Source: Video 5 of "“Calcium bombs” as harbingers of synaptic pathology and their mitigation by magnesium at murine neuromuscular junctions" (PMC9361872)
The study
The authors use isolated mouse nerve-muscle preparations to test how blocking acetylcholinesterase with the organophosphorus compound omethoate affects muscle contraction, calcium and the survival of neuromuscular junctions, and whether extracellular magnesium alters these effects.

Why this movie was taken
It is the normal-magnesium (1 mM) recording in a series of three (Videos 5-7) made at different magnesium concentrations. An isolated flexor digitorum brevis (foot) muscle from an adult mouse was loaded with the calcium indicator Fluo-4 (brighter when calcium rises) and kept for 1 h in 150 µM omethoate plus 0.5 µM µ-conotoxin GIIIB, which blocks muscle sodium channels and so muscle action potentials. The nerve was stimulated at 20 Hz for 2 s; filming covers the time during and after the train. Single panel, camera-based fluorescence microscopy. The display is blue to green; the colour scale is not explained, but presumably shows intensity. No clock or scale bar is visible in the frames supplied; frame rate (up to 100 per second in the study) and stimulus onset are not stated for this movie. The muscle can move or leave focus.

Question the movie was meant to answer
Does Fluo-4 fluorescence change during and after nerve stimulation in 1 mM magnesium, and if so where and with what time course?

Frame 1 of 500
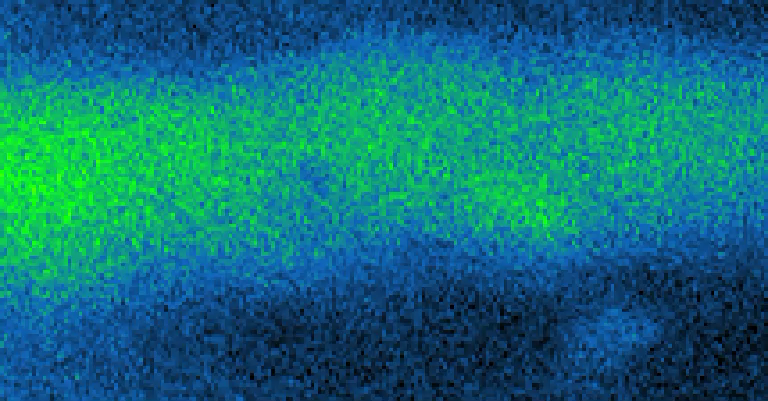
A muscle fibre, or a few closely packed ones, crosses the field as a broad band, loaded with Fluo-4, which reports free cytosolic calcium. Each fibre normally receives one motor nerve terminal. An impulse there releases acetylcholine, which opens nicotinic receptors at the endplate and depolarises it; sodium channels then carry an action potential along the fibre, and the sarcoplasmic reticulum releases calcium everywhere, causing contraction. Acetylcholinesterase ends the signal within milliseconds.

Here both ends of that sequence are altered. µ-Conotoxin blocks the muscle sodium channels, so depolarisation should stay near the endplate, while omethoate lets acetylcholine linger and keep receptors open. The 20 Hz train therefore asks whether prolonged receptor activity alone, with 1 mM magnesium outside, raises calcium, where, and for how long.

In this frame the fibre holds a moderate, diffuse signal with no sharply bounded hotspot, consistent with resting calcium, though stimulus onset is not given. The signal is stronger toward one end and in a small patch along one margin. Either could mark an endplate, but uneven dye loading, fibre thickness or focus would look the same in a single-wavelength indicator. A faint patch outside the band is probably another cell or out-of-focus fibre. Only change over time can separate these.

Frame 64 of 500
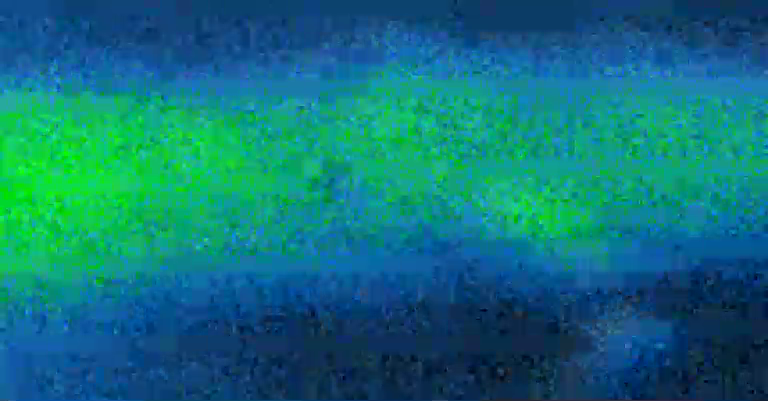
The fibre's calcium stays near its starting level, with no fibre-wide rise and no new local hotspot. The stronger Fluo-4 signal toward one end and in the patch along the margin keep their places within the fibre. The end region looks marginally stronger by the current frame, but video compression smooths the signal after the first frame, so this small difference cannot be read as calcium entry.

The marginal patch, the small dark spot within the fibre and the faint patch outside it all shift slightly in the same general direction. That suggests slow tissue drift or a pull from elsewhere in the muscle more than shortening of this fibre.

Either the nerve train has not begun, or lingering acetylcholine has not yet let calcium accumulate detectably. Without the stimulus time, the missing fibre-wide flash fits µ-conotoxin's block but does not test it. The persistence of both stronger regions makes uneven dye loading or thickness plausible, though an endplate with steadily raised calcium remains possible.

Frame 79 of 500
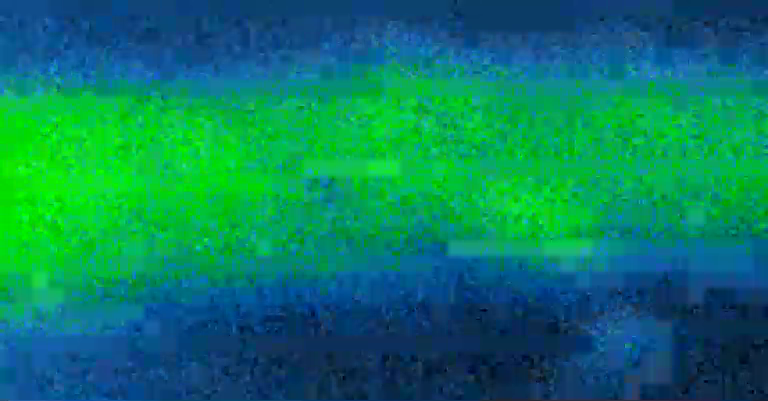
Calcium now rises abruptly along the whole visible stretch of fibre. Fluo-4 stays flat through frame 77, then brightens by frame 79, including in the previously dimmer part away from the bright end. The surroundings and the faint patch outside the fibre barely change, which argues against a simple brightness offset or a shift of focus. The marginal patch and dark spot hold their places, so no shortening is evident yet.

So fast and broad a rise cannot be calcium diffusing from one endplate. More probably, depolarisation triggered sarcoplasmic reticulum release at many sites at once. Because foot-muscle fibres are short, endplate potentials prolonged by lingering acetylcholine could spread passively this far; a residual action potential through incomplete µ-conotoxin block would look similar. The endplate's position remains unresolved.

The nerve train has probably just begun, so the earlier lack of a fibre-wide flash was likely pre-stimulus baseline and says nothing about the conotoxin block.

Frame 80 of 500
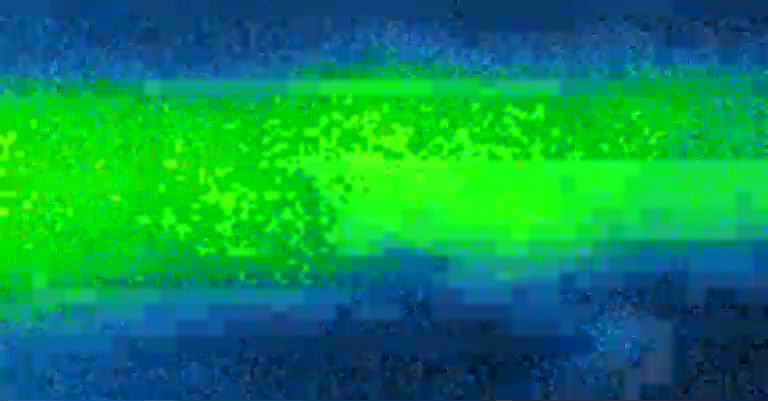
Calcium is still climbing steeply, and the fibre's middle stretch, dimmer than the bright end one frame ago, now matches or exceeds it in Fluo-4 signal. The rise also reaches toward the far end, while the surroundings and the faint patch outside barely change, so this remains a response of the fibre itself.

If filming ran near 100 frames per second, one frame is about 10 ms, well short of the 50 ms between nerve impulses. The two-step rise would then probably be one release of sarcoplasmic reticulum calcium, with Fluo-4 lagging slightly behind, rather than summation of several impulses.

The larger gain in the middle suggests that the originally bright end owed much of its signal to dye loading or thickness. It could also mean stronger depolarisation near a central endplate, but compression updates parts of the fibre unequally, so the sharp boundary there is not a calcium front. The fibre's margins stay in place, with no visible shortening yet.

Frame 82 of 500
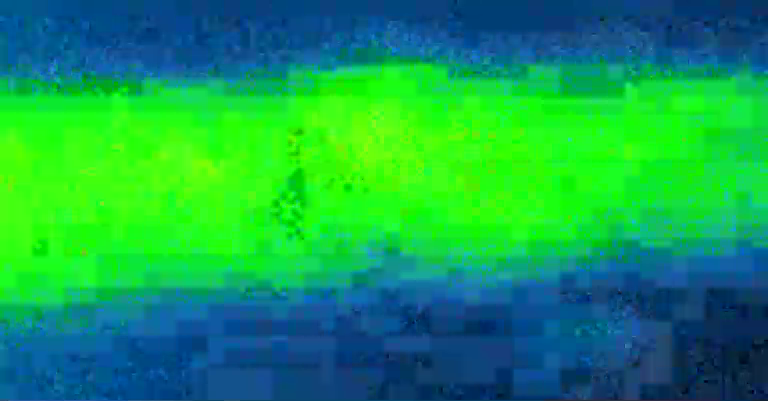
Calcium is now high along the whole visible length of the fibre. The originally bright end has caught up with the middle in Fluo-4 signal, and only the far end stays somewhat dimmer. The sharp boundary between them has vanished within two frames, so the middle's apparent lead was mostly uneven compression updating. That removes the support I drew from it for dye loading at the bright end, or for a central endplate.

Near-uniform calcium fits sarcoplasmic reticulum release all along the fibre. Fluo-4 binds calcium tightly, though, so partial saturation could hide a gradient away from the endplate. The slightly stronger area in the middle stretch, toward the margin opposite the resting patch, is a candidate endplate, but no more than that.

At 100 frames per second, the rise has lasted about 30-40 ms, still less than one stimulus interval; slower filming would allow several impulses to contribute. The margins look fuller, probably because dim edges brightened. Shortening is not evident.

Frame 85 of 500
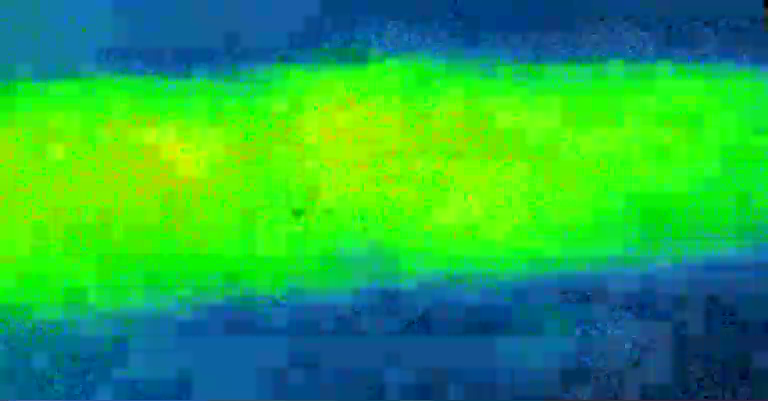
Calcium climbs again in a second step. Fluo-4 changes little from frame 82 to 83, then rises through frames 84 and 85 along most of the fibre, least toward the far end. The dye was therefore not fully saturated at frame 82.

If filming ran at 100 frames per second, this step begins about 50-60 ms after the first, close to the 50 ms between impulses at 20 Hz. A second impulse has probably released more sarcoplasmic reticulum calcium before the first load was pumped back, although uneven compression updating could exaggerate the steps.

Several stronger areas now stand out: one toward the originally bright end, one in the middle toward the margin opposite the resting patch, and a weaker one near the resting patch's own margin. That weakens my single endplate candidate. Tissue beyond one margin also brightens, from a neighbouring responding fibre or scattered light.

A blank strip at the field edge suggests frame-by-frame motion correction, as used in similar recordings from this muscle (PMC9826304), so the fibre's apparent stillness in earlier notes cannot exclude movement.

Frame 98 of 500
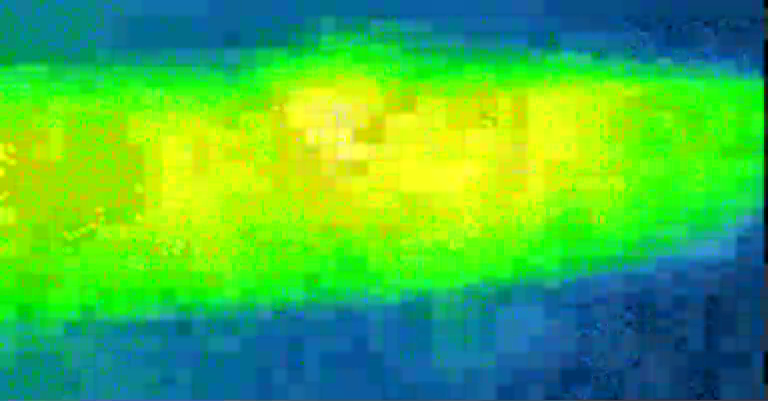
Calcium keeps building in steps. Further Fluo-4 rises peak near frames 90, 94 and 98-99, again 4-5 frames apart, so each nerve impulse probably adds one release of sarcoplasmic reticulum calcium before the last is pumped back. Read as 20 Hz, that spacing means filming at roughly 90-100 frames per second and three impulses in this interval.

The gain is now uneven: Fluo-4 climbs most in the middle stretch and at the margin opposite the resting patch, while the originally bright end gains less and the far end stays dimmest.

The fibre now appears to contract. Its middle thickens and bulges at that margin, its far end narrows, and the faint patch outside shifts toward the middle. Stronger shortening in the middle could draw out the far end. These short fibres are nearly isopotential to synaptic input (PMC9826304), so weaker depolarisation at the far end is not an easy explanation; a neighbouring fibre's pull or rotation into a different focal plane could look similar.

The peak at this margin is now the best endplate candidate, reversing some of my doubt at frame 85. However, thickening itself raises a single-wavelength signal, and patchy compression updates sharpen its edges.

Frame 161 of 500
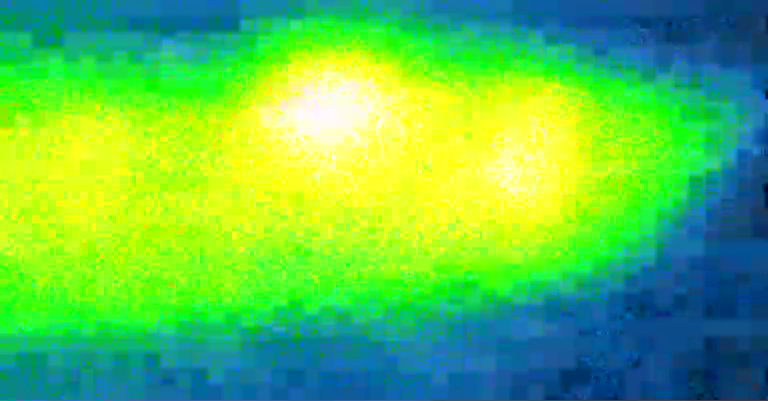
Calcium passes its peak in this interval. Fluo-4 climbs until about frames 137-150, when much of the middle reaches the top of the display scale, then falls along most of the fibre. By now the strongest signal has shrunk to a persistent peak at the margin opposite the resting patch and a weaker one farther along.

The nerve is still firing as calcium falls. The impulse-by-impulse steps blur near the peak, then reappear from about frame 158 at the same spacing of 4-5 frames. At about 94 frames per second, the decline starts roughly 0.6-0.7 s into the 2 s train. Desensitised nicotinic receptors, falling acetylcholine release or inactivated sarcoplasmic reticulum release could let calcium pumps gain ground. The slower decay at the margin fits continued calcium entry or release at an endplate. The second peak may mark a neighbouring fibre's endplate, or both may be contraction-thickened regions.

Contraction outlasts the calcium peak: the far end has withdrawn into a blunt taper and the bulge remains. That favours the far end being pulled inward over my earlier idea of its being drawn out, although leaving focus could contribute.

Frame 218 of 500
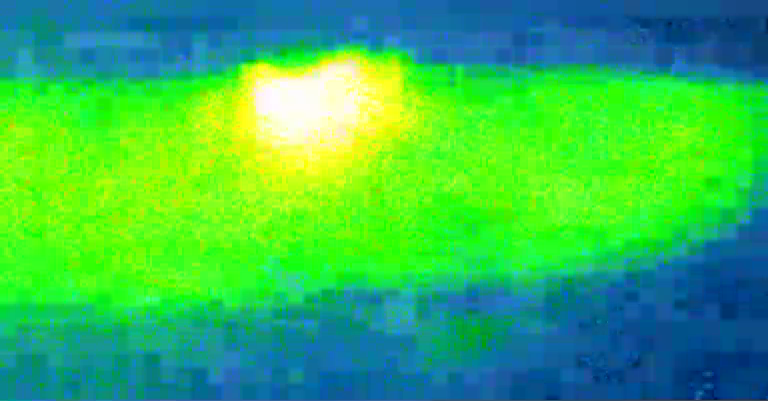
The fibre's bulk calcium falls to a lower plateau, yet each nerve impulse still raises it briefly. Fluo-4 ripples every 4.7 frames, which at 20 Hz means about 94 frames per second, and the peaks coincide from the originally bright end to the far end, while the surroundings stay flat. Depolarisation therefore probably still triggers store release along the whole fibre, but with smaller net effect than at the start of the train.

The hotspot at the margin opposite the resting patch behaves differently. Its signal stays high, and the area reaching the top of the display becomes larger and sharper, so its true peak is hidden. Returning focus could account for part of that gain. The second peak fades by about frame 189, making a second sustained endplate unlikely.

The hotspot is now a strong endplate candidate. Lingering acetylcholine probably keeps receptors there open, letting calcium in and possibly prompting local store release. The notched margin there may reflect a small local contracture, or the endplate's shape coming into focus.

The fibre also relaxes during the train: the bulge flattens and the blunt far end extends and widens again as bulk calcium falls.

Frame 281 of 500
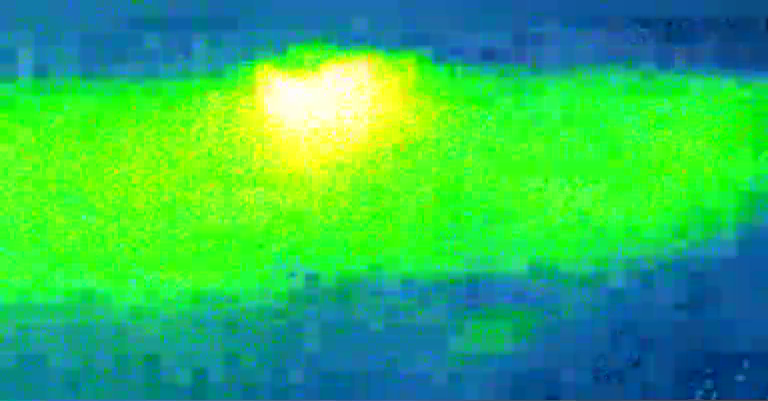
The nerve train ends in this interval. The impulse-locked Fluo-4 ripple along the fibre continues at an unchanged spacing until about frame 277, about 2.1 s after the first rise at 94 frames per second, and then stops. Until then calcium is close to a steady state: the hotspot stays nearly level, with only a slow shrinkage of the area at the top of the scale, and the rest of the fibre dims only slightly. Each impulse's release is therefore about balanced by pumping, while lingering receptor activity or local store release keeps the candidate endplate far above the rest.

With the last impulse past, both hotspot and bulk signals just begin to fall by frame 281. The clipped scale could hide an earlier decline in the hotspot.

The fibre keeps relaxing: its far end lengthens toward the field edge, and the faint outside patch shifts the same way, with the hotspot following slightly. The hotspot thus travels with the tissue, as an endplate should.

Dimmer signal now lies beyond the notch, so the notch is probably the edge of the high-calcium zone, which weakens my local contracture idea.

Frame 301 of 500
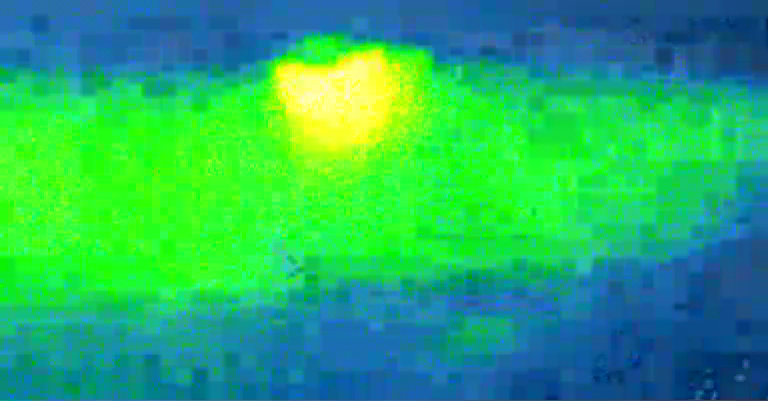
Calcium now falls together in the hotspot and the rest of the fibre, and faster than before, as expected once nerve release has stopped. No impulse-locked Fluo-4 ripple remains in this interval. The hotspot's signal leaves the top of the display scale by about frame 301, roughly 0.25 s after the last impulse response at 94 frames per second, and its spread into the fibre contracts. The main fibre dims too, most toward the far end. Pumps now remove calcium with less new receptor-driven depolarisation and entry. Even so, the candidate endplate stays well above its surroundings, probably because acetylcholine clears slowly without its esterase, or the local calcium load was larger.

The hotspot keeps its sharp notched margin, so defocus cannot easily explain its decline, but it may contribute at the far end, where relaxation can tilt the fibre.

The hotspot drifts toward the far end while the faint outside patch moves the opposite way, so their shared motion noted earlier does not persist; twisting or a separately moving neighbouring fibre is possible.

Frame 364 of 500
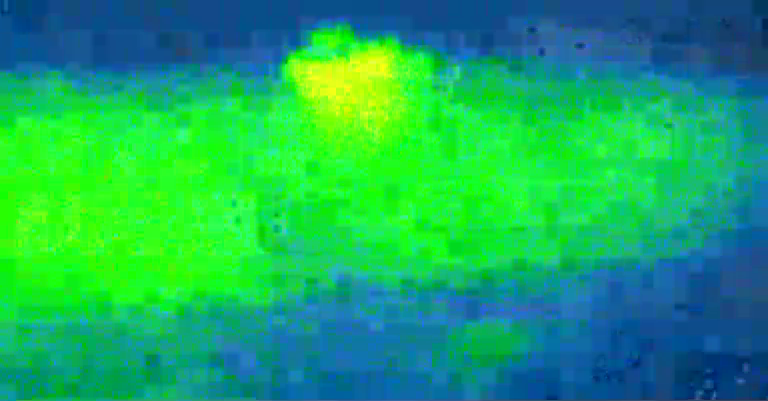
Calcium at the candidate endplate keeps falling without returning to the fibre's level. Its Fluo-4 peak fades gradually until about frame 353, then more clearly by frame 364, and shrinks mainly on the side facing the fibre's interior. At 94 frames per second this is roughly 0.25-0.9 s after the last impulse response, so local calcium outlasts nerve release, probably because acetylcholine clears slowly and keeps some receptors open. Slow removal of a large calcium load could contribute.

The rest of the fibre dims only modestly. The originally bright end changes least and again exceeds the middle, as it did at rest, so dye loading or thickness probably explains that difference.

Mechanical recovery is still under way, but slowly: the hotspot creeps a little farther toward the far end, and the outside patch reverses and now moves the same way. This fits residual tension dying away. Slow movement could also alter hotspot brightness, although its margin remains sharp and lobed.

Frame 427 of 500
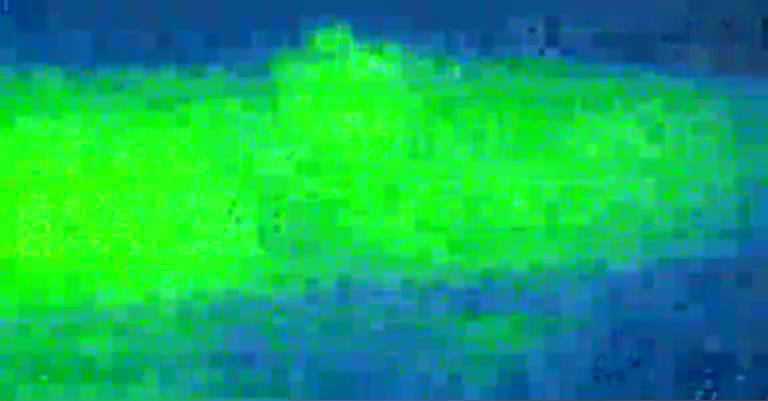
The candidate endplate loses its calcium excess in this interval. Its Fluo-4 peak first shrinks outward toward the notched margin until about frame 385, then sinks into the fibre's general level by about frame 406. This order fits calcium deeper in the fibre being cleared while a weaker source remained at the surface membrane, probably receptors still held open by lingering acetylcholine as it diffused away or the receptors desensitised. Slow clearance of stored or buffered calcium would look similar.

The rest of the fibre holds steady, so bleaching or general dimming cannot explain the local fall. Focus may contribute late, as the lobed margin softens.

At 94 frames per second, the local signal outlasts the last impulse response, near frame 277, by about 1.4 s, so it was prolonged but transient. The hotspot barely moves from frame 364 to 385 and the outside patch shifts only slightly overall, suggesting that relaxation has slowed. Calcium may still be above rest, because the fibre remains brighter than before stimulation.

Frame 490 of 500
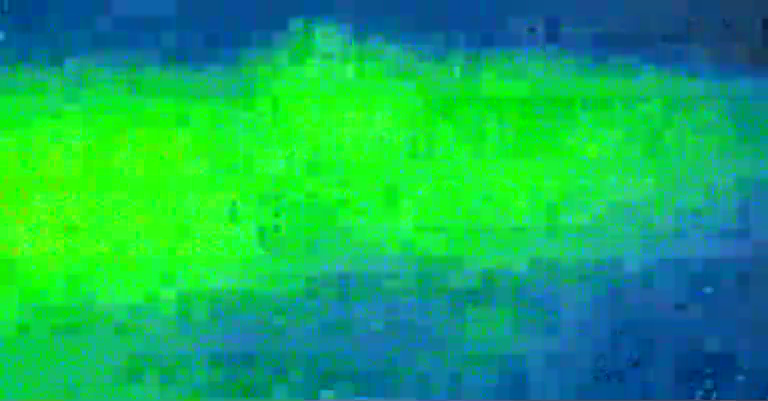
The fibre settles onto a near-steady calcium level, with no renewed rise at the candidate endplate. Any remaining calcium excess there is no longer distinguishable: by frame 490 the Fluo-4 signal in the lobed margin has softened and blended further into the neighbouring fibre, while the middle and far end stay level and the originally bright end gains slightly. Slight movement or defocus probably explains these small differences, since the lobed margin blurs and both it and the outside patch shift slightly away from the far end.

The plateau leaves it open whether the fibre's raised signal since before stimulation is slow calcium recovery or a changed fibre position and focus; the recording ends too soon to tell. Overall, the response in 1 mM magnesium was a fibre-wide transient followed by a longer, transient local rise. That pattern fits lingering acetylcholine at an endplate, though no endplate marker or untreated comparison is shown here.

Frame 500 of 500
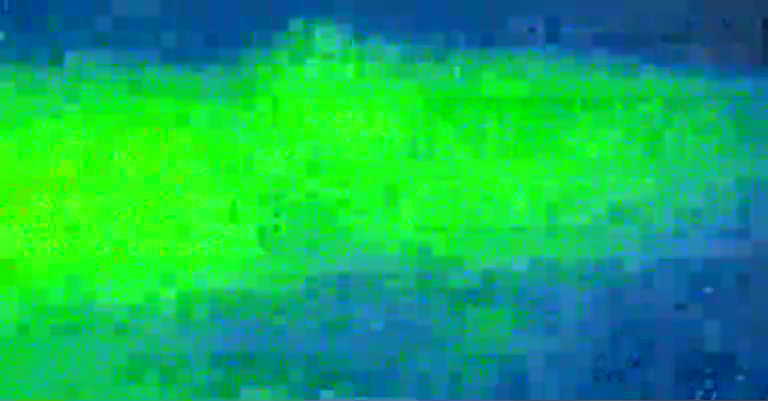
The fibre's calcium does not visibly change over these last ten frames. Fluo-4 stays level along the fibre, the candidate endplate at the lobed margin shows no renewed rise, and the fibre's margins and the outside patch hold their places, so neither calcium release nor contraction restarts. At about 94 frames per second, this is only about 0.1 s, too short to reveal slow pumping of calcium back into stores, so the plateau does not show that recovery is complete.

The local rise was transient in that its excess over the rest of the fibre disappeared, but a return to the pre-stimulus level was not shown, since the fibre as a whole ends brighter than it began. Residual calcium, probably with some effect of changed position or focus, could explain that. Whether 1 mM magnesium shaped this time course can only be judged against the other two recordings.

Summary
Nerve-released acetylcholine opens endplate receptors. With omethoate blocking acetylcholinesterase it lingers, while µ-conotoxin should prevent muscle action potentials. Calcium stayed near baseline until frame 78, then rose along the whole visible fibre by frames 79-82, too fast for diffusion from one site. Prolonged depolarisation probably triggered sarcoplasmic reticulum release. The rise built in steps, one per impulse, and peaked at about frames 137-150 as the fibre contracted. Bulk calcium then fell to a plateau and the fibre began to relax while the nerve was still firing: a ripple every 4.7 frames ran along the fibre from about frame 158 until 277, then stopped. A hotspot on the margin opposite the resting patch, where no distinct resting patch was visible, stayed high throughout the train, then declined and merged into the fibre's level by about 406. At 20 Hz the ripple means about 94 frames per second, so the fibre-wide peak came 0.6-0.75 s after onset and the hotspot outlasted the train by about 1.4 s.

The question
Largely answered. Fluo-4 fluorescence changes strongly in 1 mM magnesium. During the train (about frames 79-277) there is a fibre-wide rise, a peak, and a lower plateau on which every impulse still adds calcium. After it, bulk signal falls within about 0.5 s to a raised level, while the hotspot persists and loses its excess by 406. The hotspot is probably an endplate, though none was labelled. The fibre ends brighter than it began, so full recovery was not shown. Movement, focus, compression and the clipped display prevent measuring amplitudes. In the companion recordings of this fibre, the corresponding local signal halves about 40 frames after the train in 5 mM magnesium, against roughly 85 frames here and after return to 1 mM; these are display-scale estimates from single runs.

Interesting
1. The whole fibre responded and contracted despite µ-conotoxin (frames 79-161), and every part followed each impulse until 277. Foot-muscle fibres are short and nearly isopotential, and contraction under µ-conotoxin is reported with other esterase inhibitors (PMC9826304). Passive spread of prolonged endplate potentials is therefore plausible, but some sodium channels may escape block. Record voltage at and away from the endplate, and add more conotoxin or a receptor blocker.

2. Bulk calcium fell while the hotspot persisted and sharpened (161-239), although impulse-locked release continued elsewhere. A local source, probably receptor-driven entry, may thus add to store release at the endplate. I am moderately confident, because focus also changed. Label receptors with fluorescent α-bungarotoxin after recording, use a ratiometric dye, and compare calcium-free solution with store-release block.

3. Positions did not fully recover: at frame 500 the outside patch remains displaced toward the middle by about a sixth of the field and is brighter, and the hotspot margin still protrudes. Residual contracture or a shifted, responding neighbour could explain this. The displacement is clear; its cause is not. Film longer, measure sarcomere length, and image in three dimensions with a contraction blocker as control.

